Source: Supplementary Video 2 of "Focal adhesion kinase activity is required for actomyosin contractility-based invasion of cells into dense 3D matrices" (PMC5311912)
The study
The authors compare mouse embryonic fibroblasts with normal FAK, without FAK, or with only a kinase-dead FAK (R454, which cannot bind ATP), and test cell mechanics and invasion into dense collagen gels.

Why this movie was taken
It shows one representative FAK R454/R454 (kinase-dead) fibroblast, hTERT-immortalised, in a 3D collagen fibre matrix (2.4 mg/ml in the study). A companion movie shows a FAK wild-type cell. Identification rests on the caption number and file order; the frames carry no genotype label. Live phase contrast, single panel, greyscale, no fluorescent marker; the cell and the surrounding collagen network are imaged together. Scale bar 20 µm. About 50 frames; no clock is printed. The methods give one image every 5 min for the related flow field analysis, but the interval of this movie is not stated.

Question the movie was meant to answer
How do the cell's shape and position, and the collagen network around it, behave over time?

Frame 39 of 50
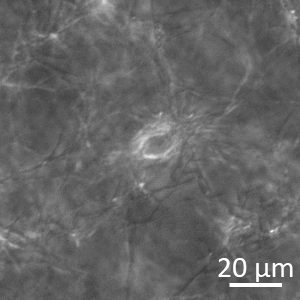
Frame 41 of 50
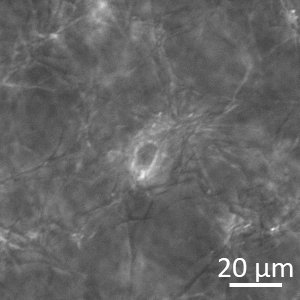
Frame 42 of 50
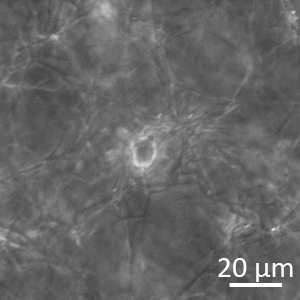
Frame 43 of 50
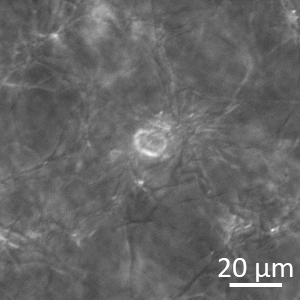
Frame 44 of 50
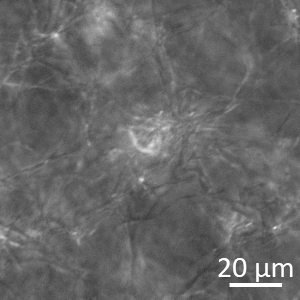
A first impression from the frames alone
Matrix pull peaks while the front withdraws, then recoils almost completely in one interval. Seen: as the body steps into the gel (frame 41), nearby fibres move toward it. They move farther in at frame 42, although the front is already retracting and the body has started back. By frame 43 they have returned close to their earlier places, while distant collagen hardly moves. Known: actomyosin pulls fibrils through integrin adhesions, and a retracting process can still carry load. Inference: in this reportedly kinase-dead cell the strongest traction comes with retraction, when a thinning grip is loaded until it fails, so the pull neither advances the body nor leaves the fibres visibly rearranged. Traction and progress seem uncoupled here. There is one event, and focus changes during it.

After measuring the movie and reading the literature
Kinase-dead fibroblast tugs collagen, slips, fibres spring back
In one event in one movie, a fibroblast reported to carry kinase-dead FAK dragged nearby collagen fibres 2 to 3.5 µm toward itself as it stepped forward and then began to withdraw, and one frame later the fibres had sprung back almost to where they started.

This rests on one event, in one cell, in the only R454 movie. Of three reaches to the same bright fibre node, one moved the fibres clearly. No marker shows adhesion or myosin, so cause and mechanism are untested.

What is seen is solid. Between frames 40 and 41 the body stepped 3.5 µm forward while the front stayed at the node. At 42 the front withdrew 3.4 µm and the body started back; at 43 the front withdrew another 4.9 µm. The junction moved toward the cell by 1.1 µm, then 2.0 µm, and was back at 43; a fibre spot to the left moved 3.5 µm and regained 80% in one interval. The steep limb of the curved fibre moved about 3 µm. These are the three largest fibre-zone motions of 49 intervals. They converge on the cell tip and fade beyond 17 µm.

Focus had to be taken seriously: it explains 59% of the junction's motion in the other frames. Yet it predicts +0.1 and -0.5 px at 41 and 42, against -3.1 and -5.1 observed.

The simplest reading is a bound front that is drawn back, loads the fibres and lets go. Fibres moved with the front up to 42 and against it afterwards. The first reader's wider claim, that traction and progress are uncoupled, does not hold as stated. At least half of the pull built during advance, and the few right-hand blocks read larger at 41. At frames 30 and 48-49 the cell reached the same node without a clear pull, though a small one is not excluded.

The wild-type movie does not settle whether FAK matters. Three of four patches stayed displaced toward that cell to the end, one did not, and the estimate is noisy.

The source paper says R454 cells 'failed to detectably alter the matrix' and plots time-aggregated flow that equals wild type at the cell edge and falls off faster. Its adhesion forces are lower. It does not describe this recoil in what I read. Matrix pulling during retraction is known from endothelial sprouts in collagen (PMC6946139), and fibroblast pseudopods pulling without locomotion from PMC2764386. What remains is a new example of a known behaviour. It would matter more if several R454 cells pulled as far as wild type but failed to hold.

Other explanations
1. Refocus or z-shift of oblique fibres (0.05-0.1). For: focus explains 59% of junction motion in other frames, and the curved fibre changes look at 42. Against: predicted shift at 41/42 is +0.1/-0.5 px against -3.1/-5.1 observed; fibres converge. A local z-pull by the cell itself is not excluded.
2. Stage drift (under 0.02). 0.15 px or less at 40-43.
3. Neighbouring out-of-focus cell pulling the gel (0.05). For: a blurred body at the top also changes at 41-43 and gives the largest reversal in the scan. Against: about 60 µm away, centroid shifts only about 4 px in x, collagen between hardly moves.
4. Copied or misordered frame (under 0.02). Frame 42 correlates 0.86 or less with every other frame in the fibre zone.
5. Signalled adhesion disassembly instead of overload: not separable, roughly even odds within the main explanation.
6. Pull driven mainly by body advance: partly true, 52-67% of displacement is present at 41.

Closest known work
Nearest: PMC6946139 (opened), endothelial sprouts in collagen, SPIM. During a retraction of about 20 µm beads move toward the protrusion, and the authors conclude that retraction raises contractile pull. Same: matrix pulled during protrusion retraction in 3D collagen. Differs: sprouts, normal FAK, no snap-back within one interval in the passages read.
PMC2764386 (opened), ocular fibroblasts in collagen: pseudopods pull fibres toward the body without locomotion, direct pulling during retraction suggested. Differs: net displacement retained, phases not examined, no FAK mutant.
PMC8942371 (opened in passages), 2D protrusion-retraction with Rac1 and traction timing.
PMC5668372 (abstract only), platelet filopodia pulling fibrin hand over hand.
PMC5311912 (source, opened), weaker aggregate flow in R454.
Searches for pull and recoil in FAK-mutant cells in 3D found only the source paper. Left as new: one example of pull, slip and near-complete recoil in a cell reported as kinase-dead.

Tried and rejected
First registration script failed, rewritten. Template tracking of the curved fibre at 42 unreliable with and without rotation; ridge positions used instead. Drift, frame copying, and focus tested and not sufficient. Block reversal scan ranked the blurred top body first; it is an out-of-focus cell, not fibres. Other reaches tested, no clear pull. Wild-type recoil: not clear; first tracks mixed with image shift, repeated with drift correction, still noisy with a partial return at 7->8. My earlier statement that the wild-type pull is mostly held is narrowed to 3 of 4 patches in 1 cell.

